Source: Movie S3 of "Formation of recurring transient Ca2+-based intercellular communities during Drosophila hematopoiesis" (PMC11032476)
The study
The authors dissect intact lymph glands, the blood-forming organ of the Drosophila larva, keep them alive in culture, film calcium in the blood progenitors, and use computational analysis to ask how signalling in single cells relates to signalling in groups of cells. They also test the role of gap junctions.

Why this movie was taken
It is a close-up of a few blood progenitors, apparently in an untreated wild-type gland (probably mid-third instar; the caption does not say). Progenitors express the calcium sensor GCaMP6f under Tep4-Gal4 (green, brighter when calcium rises). Dots are overlaid by the authors on cell centres: in the matching figure, red means scored active (calcium peak) and blue inactive. Whitish or pale dots are not explained. Any polygon or line is also an analysis overlay. Confocal, single panel, 16 frames about 2.3 s apart; the printed clock runs from 0 to 35 s. Scale bar 7 µm. Images were not stabilised.

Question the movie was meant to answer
Which progenitors change in calcium, when, and how does the activity of each cell relate in time and position to that of its neighbours?

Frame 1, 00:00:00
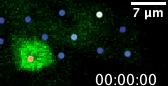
A single blood progenitor is in a high-calcium state while the progenitors packed around it are dim. These are Tep4-expressing cells of the lymph gland's medullary zone, a reserve that either stays undifferentiated or matures into blood cells. Other work links their calcium level to that choice: raising IP3 receptor levels in them reduces crystal cell formation (PMC7781598). In such cells, cytosolic calcium typically rises when the ER releases it through IP3 receptors, with store-operated entry refilling the supply, and falls as SERCA and plasma-membrane pumps clear it. Innexin gap junctions can pass calcium or IP3 between touching cells, so a spike may stay private or recruit neighbours; the movie probes which.

Here GCaMP6f is raised across one 7–8 µm cell, strongest in its core, and the cell is scored active, so this is a whole-cell elevation rather than a local one. It was already high when filming began, so its onset is unknown. The nearest neighbours, with centres only about 5–6 µm away, are dim and scored inactive, so the strong elevation is confined to one cell for now. A faint glow lies under and between the two palest marks, and signal is nearly absent in the cells farthest from the first. Low calcium, uneven Tep4-driven expression, which explains most resting brightness differences among these cells (PMC12665145), or focus could cause this. The two palest marks are unexplained, so I draw no activity from them.

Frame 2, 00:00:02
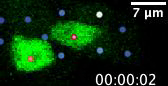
A second progenitor has fired: its calcium went from near baseline to high across the whole cell within one 2.3 s interval, and its mark switched to active. The speed suggests release from internal stores, probably regenerative through IP3 receptors, though the sampling is too coarse to show where in the cell it began. The first progenitor stays active, and its GCaMP6f signal is brighter and more even, so its calcium was probably still climbing when filming began.

The two marked centres are about 10 µm apart, but the cells' facing edges nearly meet. The order fits calcium or IP3 passing through a gap junction, but one pair cannot rule out independent firing or a shared signal. Cells flanking the pair remain inactive, so calcium is not spreading evenly to every neighbour. The second cell's earlier dimness, at least, reflected low calcium rather than missing sensor, and its pale mark had covered a cell not yet firing.

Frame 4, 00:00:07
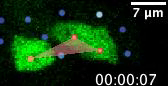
A third progenitor has joined, so activity now runs through a chain of neighbours, first cell to second to third. By 4 s the third cell's calcium had risen enough to be scored active, and by 7 s its GCaMP6f signal is clearly stronger, so its rise spans more than one sampling interval. Its centre is about 6 µm from the second cell's, and their signals now abut without a visible gap.

This order of onsets strengthens the case for relay, probably IP3 or calcium crossing gap junctions and triggering fresh store release, although a shared stimulus with different cell delays, or chance firing, remains possible. The second cell has dimmed by about a fifth since 2 s, and the first is beginning to fade, consistent with clearance overtaking release. Both were brightest in the same 2 s sample, whereas the third is only now at its strongest. The sequence therefore rests on when each cell switched on; the peaks of the first two cannot be separated at this sampling rate.

The authors' polygon links the three active cells. The inactive cell at its edge, close to both the first and second, has not been recruited so far, so being close has not been enough for prompt recruitment.

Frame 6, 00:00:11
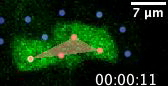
A fourth progenitor has been recruited while the first clears its calcium. The fourth cell lies between the first and second, and it brightens faintly by 9 s. By 11 s its GCaMP6f signal has climbed from almost nothing to more than half the third cell's level, and it is scored active. It is a late responder, switching on about 5 s after the third. Its lower brightness need not mean a smaller calcium rise, since Tep4-driven expression varies widely among these cells (PMC12665145).

Its timing complicates a simple outward relay. Its centre is about 6 µm from the first and 4.5 µm from the second, yet it fired after the third, which is farther from both. Distance alone therefore does not set the order. Unequal gap-junction coupling, store filling or IP3 sensitivity could delay it, and independent firing remains possible.

The first cell loses about a third of its signal throughout in 4 s, although still scored active. GCaMP6f releases calcium within about a second (PMC5138832), so the fade probably tracks pumping by SERCA and plasma-membrane pumps. The second and third cells remain elevated, so four staggered transients now overlap. The other marked neighbours stay inactive.

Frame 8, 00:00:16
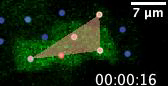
The group's shared calcium episode is winding down even as its edge gains another, faint member. GCaMP6f signal falls in the first three cells by 14 s and further in all three by 16 s, so clearance now outpaces release in them. Between 11 and 16 s each of the three loses about 40% of its signal, while the fourth, recruited last, rises to 14 s and then eases back, ending almost where it was at 11 s. That contrast argues against a focus shift or bleaching dimming everything equally. The first and second, brightest together at 2 s, have each fallen to roughly 40% of that level, so they clear at similar rates although the second is the dimmer cell.

At 16 s a fifth progenitor, about 7 µm from both the second and third, is scored active. Its signal is barely above background, but it has nearly doubled since 14 s while its bright neighbours faded, so it is probably beginning a small real rise and not catching their stray light. Its position suits relay from either fading neighbour, though chance firing is possible. The remaining marked cells stay inactive, including one beside the first and second, so recruitment remains selective.

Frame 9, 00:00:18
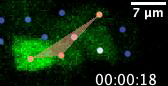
The first progenitor fires again: within one 2.3 s interval its calcium jumps from a faded level to a strong whole-cell rise, so the earlier winding down was the gap between two of its transients. The cell had been dimming since about 7 s and had not fully returned to rest. A second spike this soon suggests its stores still held releasable calcium and its IP3 receptors had recovered from inhibition, as in an IP3-driven oscillation. A fresh input from a coupled neighbour is possible, but none of the cells around it rose just before; only the fifth did, faintly and about 16 µm away.

Clearance continues in the second, third and fourth cells, whose GCaMP6f signals fall further. The third drops out of the polygon, and its mark turns pale, consistent with leaving the active state. The second and fourth are still scored active despite weak signal. The fifth brightens again, to about three times its 14 s level, while the second and third beside it fade. It therefore seems to make a real but very small response, far weaker than the first four. The new spike in the first cell has not yet visibly spread, and the inactive cell touching the first stays dark.

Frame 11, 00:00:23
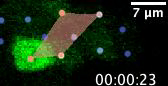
A sixth progenitor is firing while the first sustains its second calcium rise. The sixth, silent until now, passes through a pale mark at 21 s to an active score at 23 s. Its GCaMP6f signal climbs over these two intervals to about five times its resting level, roughly half the fourth cell's peak, so this is a dim but clear response. The first cell's signal strengthens to about 21 s and stays high, probably because store release still balances pumping.

The sixth cell's centre is about 11 µm from the first, and the marked cell between them stays inactive. A simple relay along that line is therefore unlikely. The fading second cell is only about 5 µm away, and the fifth, which rose just before, about 7.5 µm; either could have passed on IP3 or calcium with a delay, but independent firing fits as well.

The second and third cells sink toward baseline. The fifth's mark pales as its small signal falls back from its 18 s level, so its rise was brief. The pale marks now look like intermediate activity levels, so the polygon groups cells of very unequal activity.

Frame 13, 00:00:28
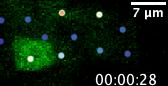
The group's activity is collapsing as the first progenitor ends its second transient. Its GCaMP6f signal falls throughout the cell by 25 s and further by 28 s, when it no longer scores fully active, so about 7–10 s after this spike began, pumping outpaces release. It remains the brightest cell present, so calcium has not yet reached baseline.

The second spike has not reproduced the earlier sequence. The second and third cells reach baseline, and the fourth keeps fading and falls out of the active state. All three were still partly raised when this spike began, so they may be refractory, with IP3 receptors still inhibited or stores not refilled, or coupling may be too weak to carry every spike. So a strong rise in one cell does not by itself recruit its neighbours.

The sixth's signal eases by about a third but stays well above its earlier resting level, and it remains scored active while the much brighter first does not. The first was itself scored active at 14 s when about as bright as it is now. The score therefore probably depends on each cell's own recent trace, not absolute brightness. The polygon vanishes with only one cell clearly active.

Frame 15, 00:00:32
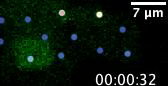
The group is returning to rest, with the first progenitor clearing the last strong calcium signal. Its GCaMP6f signal falls at 30 s and again by 32 s, dimming across the whole cell while remaining about twice as bright as its surroundings. The second transient gained most of its height within one 2.3 s interval and peaked by 21 s, but its fall has now lasted about 11 s. That asymmetry fits rapid store release followed by slower removal through SERCA and plasma-membrane pumps.

No neighbour visibly rises as the first cell declines, so its second transient still shows no convincing relay. The fourth reaches a clearly inactive score, and the second and third stay near baseline. The unmoved cell at the first's edge has now stayed silent through both transients, suggesting weak coupling or low excitability.

The sixth's mark pales as its faint signal fades further. The fifth's score dips and recovers without a convincing calcium rise, probably noise near threshold rather than a new response.

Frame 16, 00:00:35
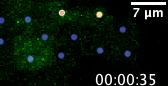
The first progenitor has almost cleared its second calcium transient, bringing the group's strong activity to an end. Its GCaMP6f signal falls further across the whole cell to a faint residue, and its mark moves toward inactive. This decline, now about 14 s long with a half-time of roughly 5–7 s, fits continued pumping by SERCA and plasma-membrane pumps with little further release.

The second, third and fourth cells stay quiet, as does the cell at the first's edge. The second cell now sits at less than half its brightness at 0 s, while silent cells kept theirs, so bleaching is unlikely. Its calcium was probably already slightly raised before it fired. The sixth stays about three times brighter than before its rise. It and the fifth shift slightly toward active as faint sensor signal increases around them, but this is near noise and could be low-level activity or a small focus change.

Overall, one cell fired at least twice. Three neighbours joined strongly, with staggered timing, around its first transient; the fifth and sixth made weaker rises, the sixth during the second transient but not next to the first cell. That fits conditional gap-junction coupling, shaped by each cell's excitability, but without blocking the junctions this movie cannot exclude independent firing or a shared stimulus.

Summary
Tep4-expressing blood progenitors in the lymph gland produce brief whole-cell calcium transients, probably by IP3-driven ER release followed by pump clearance. Gap junctions may pass the trigger between cells.

At 0 s one progenitor was already high in calcium. A second fired by 2 s and a third by 4–7 s, forming a chain of neighbours. A fourth, lying between the first two, rose at 9–14 s to about 60% of the third's brightness. The first three were fading by 14 s and the fourth by 16 s. The first cell then fired again by 18 s, peaked near 21 s, and declined almost to baseline by 35 s, with a half-time of about 5–7 s. A fifth cell made a very faint, brief rise at 16–18 s. A sixth rose about fivefold at 21–23 s, to half the fourth's peak, and stayed partly raised. None of the cells around the first visibly followed its second spike.

The group therefore behaved as a set of individually excitable cells that were strongly active together once, then returned to near rest around one repeating cell. What either pattern does for progenitor maintenance is not tested here.

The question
Partly answered. Five progenitors clearly change calcium: the first twice (before 0 s and at 18 s), the second at 2 s, the third at 4–7 s, the fourth at 9–14 s and the sixth, dimly, at 21–23 s; the fifth's small rise at 16–18 s is measurable but near background. The 7 s frame shows overlapping activity in adjacent cells, with centres roughly 6–10 µm apart, so activity is clustered but staggered. The first and second were brightest in the same 2 s sample, so the order rests on onsets. Proximity does not set it: the fourth lagged the more distant third, and a cell touching the first stayed silent. The 18 and 28 s frames show a second spike without clear spread. The movie cannot separate gap-junction relay from independent firing or shared input. In the companion wild-type film (Movie S2), single progenitors sometimes fire with no other marked cell active, so independent firing does occur. The active score does not follow brightness alone.

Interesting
First, only the first cell visibly repeated, with peaks roughly 14–19 s apart (the sensor display saturates in part around the first). It may be a pacemaker-like progenitor with higher IP3 production or faster store recovery, like the "initiator" cells modelled in wing discs (PMC8601605). Low confidence from two spikes, and in Movie S2 a cell fires again after more than a minute, so repetition is not unique; longer recordings, with IP3 receptor knockdown in single-cell clones, would test it.

Second, the same cell's second spike recruited no clear followers among its neighbours. The second, third and fourth cells had not returned to rest when it came, so they may have been refractory, or the first sequence may have been coincidence. Moderate confidence in the observation, low in the cause. Repeatedly uncaging IP3 in one cell at varied intervals, with and without innexin knockdown, would distinguish them.

Third, the neighbour touching the first cell stayed dark through both transients. Its faint signal is steady and close to the second cell's level before firing, so lack of sensor is less likely than weak coupling or poor excitability, though focus is not excluded. The silence is fairly certain, its meaning is not. Dye transfer would test coupling, ionomycin would confirm the sensor responds, and a z-stack with a membrane marker and differentiation reporter would show contact and cell state.

